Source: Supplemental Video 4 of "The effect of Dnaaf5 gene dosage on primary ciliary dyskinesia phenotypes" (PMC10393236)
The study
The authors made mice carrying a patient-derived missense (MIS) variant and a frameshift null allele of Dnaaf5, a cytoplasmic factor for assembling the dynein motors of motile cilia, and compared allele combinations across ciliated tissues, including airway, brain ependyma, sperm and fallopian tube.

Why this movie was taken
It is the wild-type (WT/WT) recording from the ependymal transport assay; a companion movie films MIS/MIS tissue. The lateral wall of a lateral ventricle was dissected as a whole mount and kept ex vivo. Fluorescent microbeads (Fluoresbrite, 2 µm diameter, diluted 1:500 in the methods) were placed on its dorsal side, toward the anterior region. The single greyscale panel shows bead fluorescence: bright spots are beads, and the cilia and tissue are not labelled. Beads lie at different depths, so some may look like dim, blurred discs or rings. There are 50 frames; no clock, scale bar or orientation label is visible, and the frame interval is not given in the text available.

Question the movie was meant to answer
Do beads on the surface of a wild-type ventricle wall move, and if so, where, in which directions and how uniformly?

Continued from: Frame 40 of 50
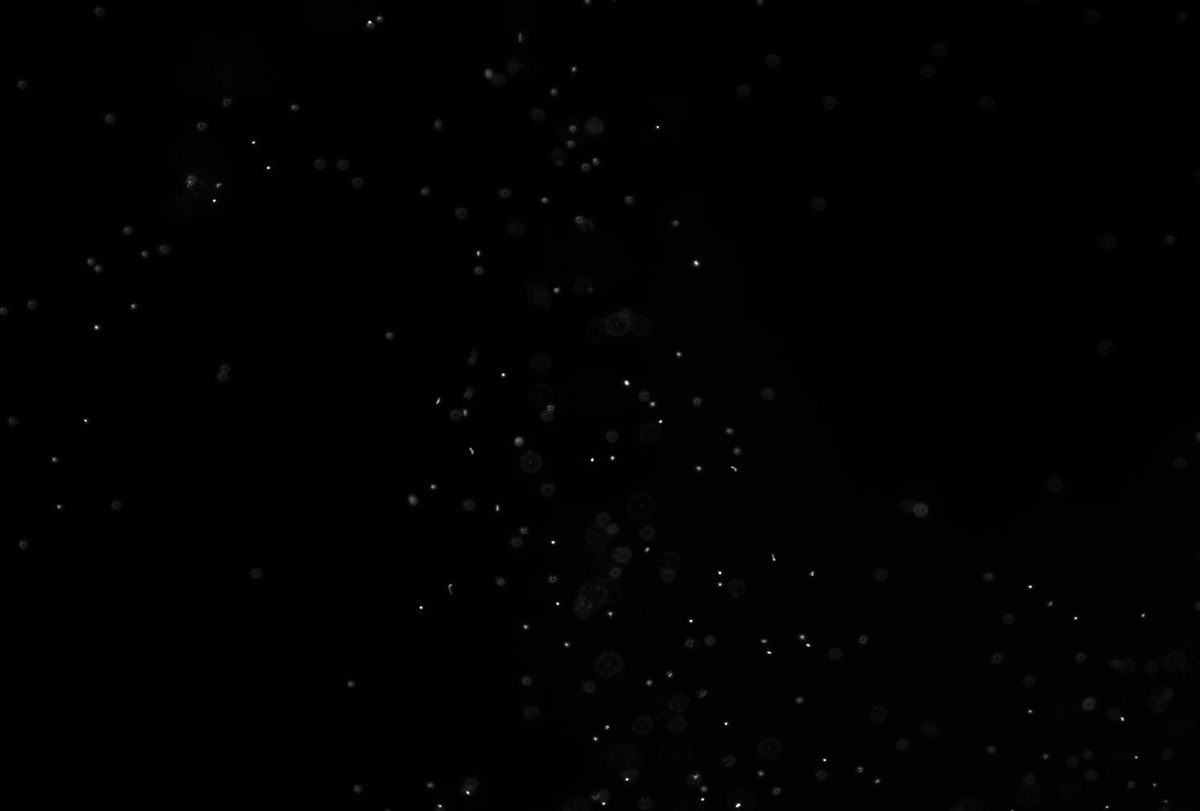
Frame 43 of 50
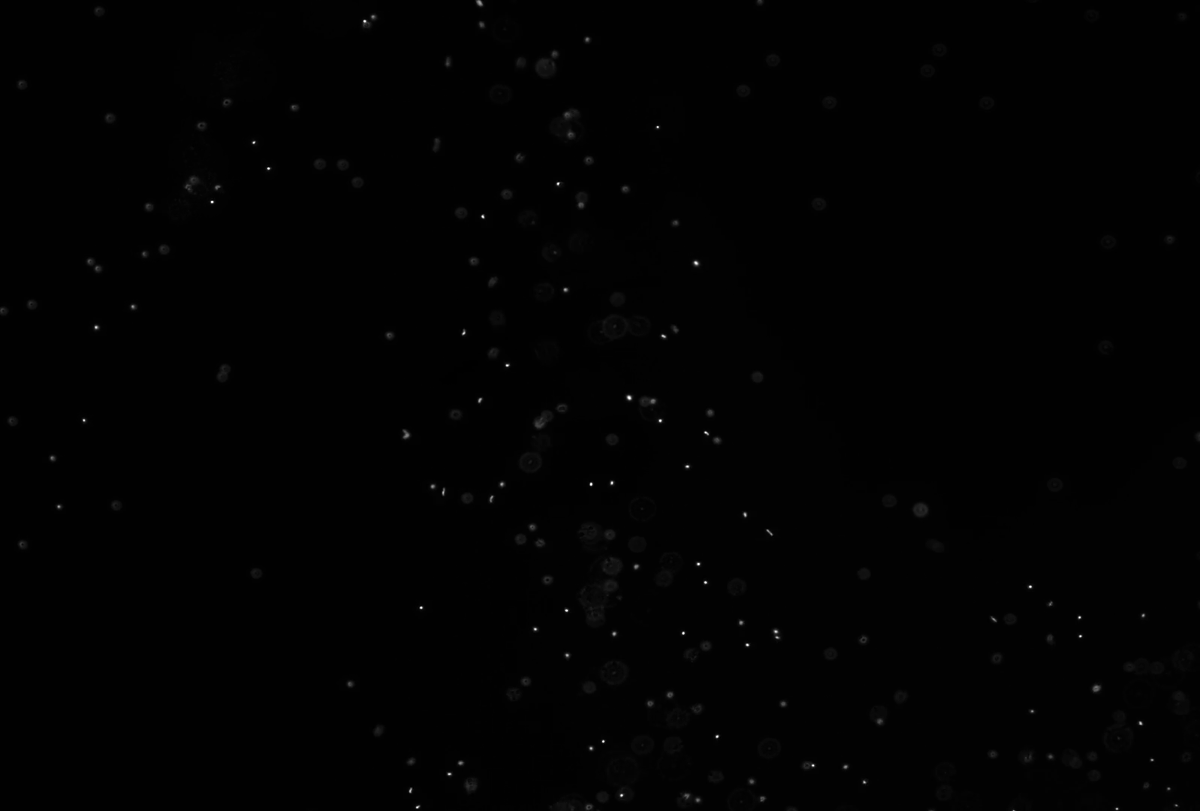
Ependymal cilia still drive both flanks without fading, and the streams are probably layered above the wall. On the fast flank, two beads smear into dashes as they take long steps side by side, one having sharpened from a blur, and draw level on either side of a blurred bead that barely moves. That bead has crept forward since the movie began, at less than a tenth of their speed. A simple gradient across the stream would not leave slow fluid between them, and its steady creep argues against snagging, so it probably lies in a slow layer at another height or rolls along the wall. The inner runner closes on a bead that slows as it turns inward, while an outer bead kinks in mid-travel, again suggesting uneven ciliary pushing.

On the opposite flank, a blurred bead stretches into an arc and nearly catches a sharper one. Near the narrow end, a large defocused bead crosses quickly past the slow cluster, so forward flow there is faster at some depths.

The same interior pair keeps retreating in step, whereas a bright bead nearer the narrow end retreats about half as fast, consistent with return flow starting slowly near the dividing region.

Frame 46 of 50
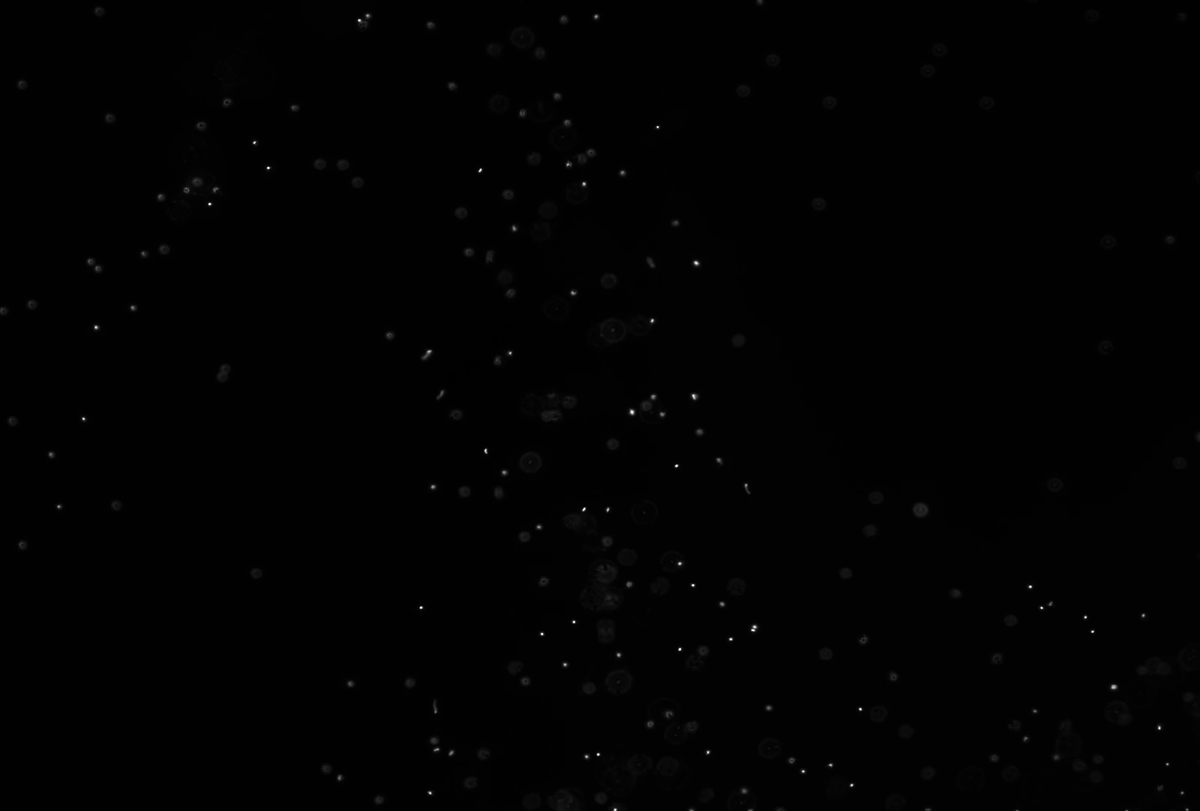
Ependymal cilia probably push mainly along the outer margin of the fast flank, because beads lose speed as they curve inward. Three beads at different points along that flank all shorten their steps as they turn toward the interior. Two smeared beads farther out keep steps at least as long, and the follower closes on its leader. The limited stretch I inferred earlier is therefore better seen as a strip along the margin.

On the opposite flank, a blurred, smeared bead leaves a sharp neighbour behind, taking steps several times as long. Depth probably adds to this shear. Nearby, a sharp bead catches a slower one until their images merge, while another outer bead lengthens its steps and blurs.

The interior pair still retreats evenly, spreading only slightly, and the bright bead nearer the narrow end retreats about half as fast. In the corner group, a smeared bead blurs as it heads toward the band while others move away, so that divide also persists.

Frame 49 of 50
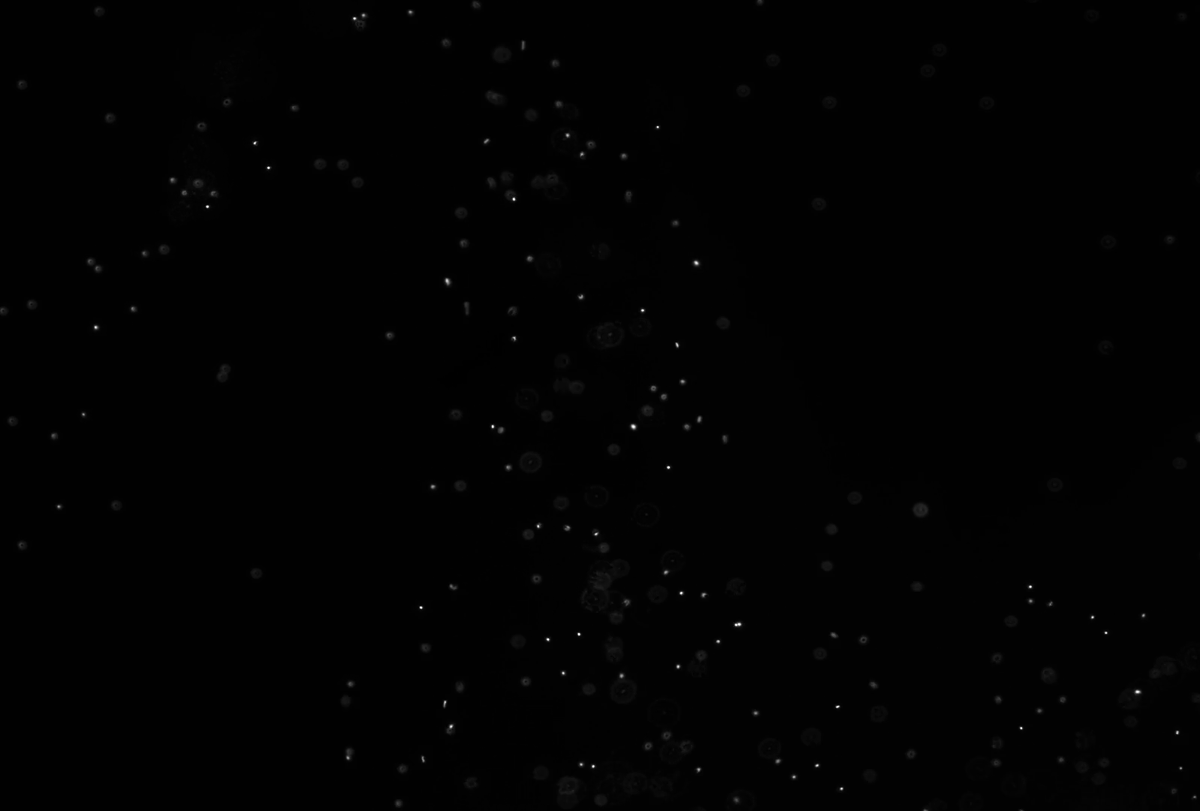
Ependymal cilia are probably still setting up layered shear along both flanks. On the opposite flank, the two beads whose images had merged separate again: the faster one passes straight through and pulls ahead, with steps several times as long. They were therefore probably at different heights, rather than sticking together. A second bead nearby also overtakes a slow neighbour.

On the fast flank, a blurred bead passes a sharp one in the same way, taking steps about three times as long. Another blurred bead slows as it draws level with a sharp bead that is itself slowing and turning inward. The two smeared outer beads keep their lead over such inward-turning beads, the follower still closing, which supports the marginal driving strip.

Propulsion does not fade everywhere inward: a smeared bead on the opposite flank lengthens its steps toward the narrow end. The interior pair no longer retreats straight: both beads bend toward the fast flank, the nearer one most, as the return current rounds the broad-end side of the eddy. The corner group still divides. Sustained flow this late fits ongoing beating in wild-type tissue, although the cilia themselves remain unseen.

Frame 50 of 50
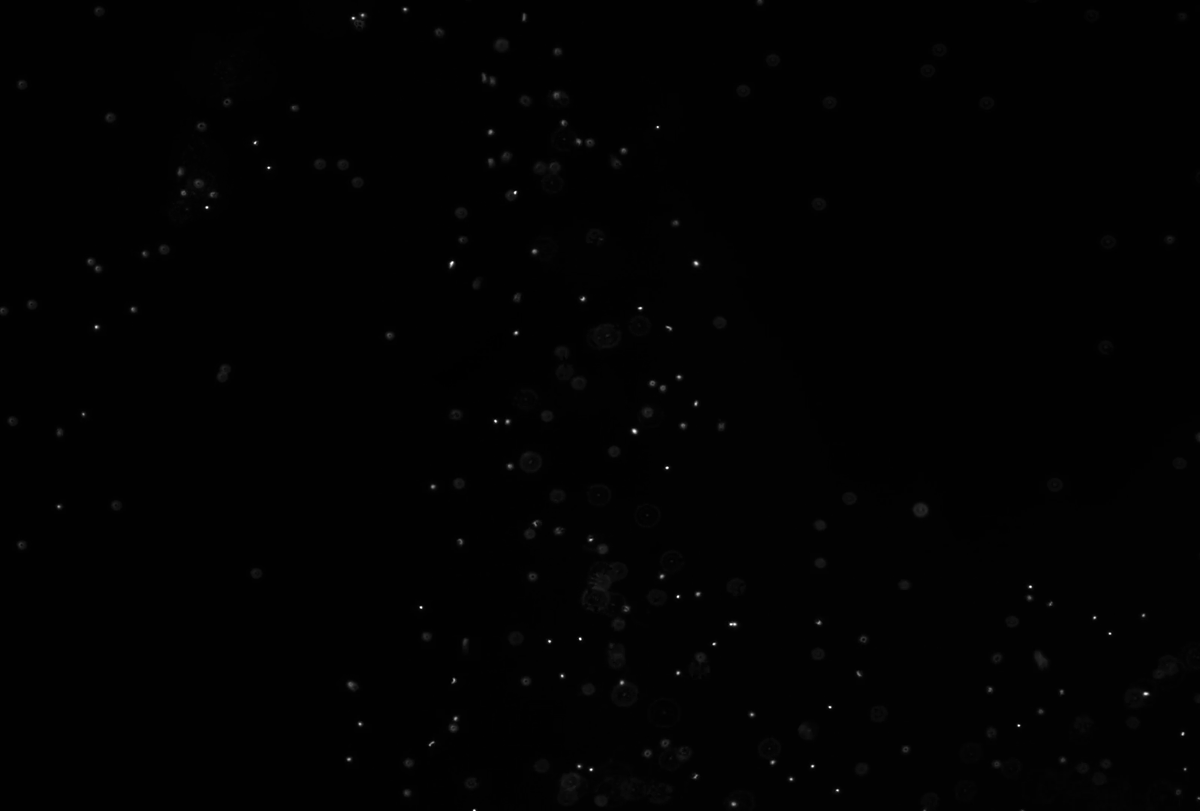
Ependymal cilia are probably still propelling both flanks at the end, and the circulation pattern is intact. On the fast flank, a bead toward the broad end takes one of the longest steps, while smeared beads farther along keep advancing. On the opposite flank, a hooked bead moves forward and inward. Near the narrow end, a blurred bead almost draws level with a sharper one that barely advances, again suggesting layered flow. In the interior, the leading bead of the pair now moves almost straight sideways toward the fast flank, while other bright central beads slip backward.

Far outside the fast flank, a bead smears as it passes a small cluster whose members creep slightly backward. It has followed much the same slow, curving approach that another bead took to this cluster earlier, past neighbours that never move. A weak local stream therefore probably runs there, perhaps over its own patch of cilia rather than drawn along by the flank, and some still beads beside it are more likely stuck than in still fluid. The corner group still divides.

This wild-type wall thus sustains directed but non-uniform transport. Without a frame interval its speed is unknown, and any effect of Dnaaf5 dosage needs the MIS/MIS comparison.

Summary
Ependymal tufts of motile cilia, bent by axonemal dyneins, probably drive the fluid that carries these beads, though no cilia are visible. Already by frame 3, beads on both flanks of the central band streamed toward its narrow end, some leaving the field by frame 9. Interior beads drifted back. By frames 9–15 the turning paths suggested two slow eddies sharing a central return current, with forward and return fluid dividing near the narrow end (frames 28–34). Single beads then traced these turns: one reversed near the narrow end around frames 15–27, and another turned through more than half a circle (frames 12–33). Steps were longest toward the margins and shortened inward (frames 23, 46), so propulsion is probably concentrated there. The longest tenth of fast-flank steps was near 30 image pixels per frame in both the first and last ten frames; typical interior return steps were about 5. Beads passing closely or through one another's images (frames 25, 37, 46–49) showed that height also affects speed. The corner group fed the band on one side and moved away on the other. Flow persisted through frame 50 without overall fading, making residual deposition flow unlikely as the main cause. Times are frame numbers because the interval is unknown.

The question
Yes, beads move on this wild-type wall, directionally but not uniformly. Flank beads travel toward the band's narrow end, angling inward (frames 3–11, 23, 46); central beads move backward (frames 5, 15, 40) and bend back toward the fast flank (frames 31–34, 46–50); corner beads go both ways (frames 3–50). Many beads outside the band stay fixed while a few follow a weak stream of their own (frames 31, 50), so stillness partly reflects sticking. The movie answers clearly whether and where beads move within the field, but only partly how uniform near-surface flow is, because depths are mixed. It gives no absolute speed, anatomical direction or proof of ciliary drive. In the companion MIS/MIS movie, moving beads typically advance about a quarter as far per frame, and under 1% of tracked steps exceed 8 image pixels, against about 14% here. If the two were recorded alike, that supports ciliary drive of the fast streams. Yet MIS/MIS beads also drift slowly in company, so shared drift alone does not show beating, and one movie per genotype cannot measure a Dnaaf5 dosage effect.

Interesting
First, the paired eddies (frames 9–15, 28–34, 46–50) could mean that marginal cilia drive recirculation, perhaps shaped by the dish, or that central tufts beat in reverse. The second is realistic: in mouse lateral-ventricle explants, neighbouring ciliary domains with different beat orientations produce differently directed microflows (PMC11870595), and opposed third-ventricle streams overlie oppositely beating cilia (PMC7017332). I am confident of the counterflow and the turning paths, but not of which explanation holds. Depth-resolved bead tracking, basal-foot orientation mapping and a changed chamber height would separate these.

Second, fast beads smear into dashes or arcs and return to points, sometimes together (frames 15–23, 37), even when their steps change little. Most dashes on fast beads lie along the path, so exposure blur during travel explains much, but the change from dash to point suggests speed that pulses within a frame interval. Individual ciliary strokes are a possible cause; confidence is low to moderate. High-speed imaging of labelled cilia with single beads could test whether displacement follows beat phase, and slowing the beat should slow it.

Third, the corner group keeps dividing (frames 3–50). This may mark a boundary between differently oriented ciliary domains, or wall relief splitting the flow. The divide is well supported, its cause uncertain. Mapping cilia polarity and wall topography in the same tissue would help.

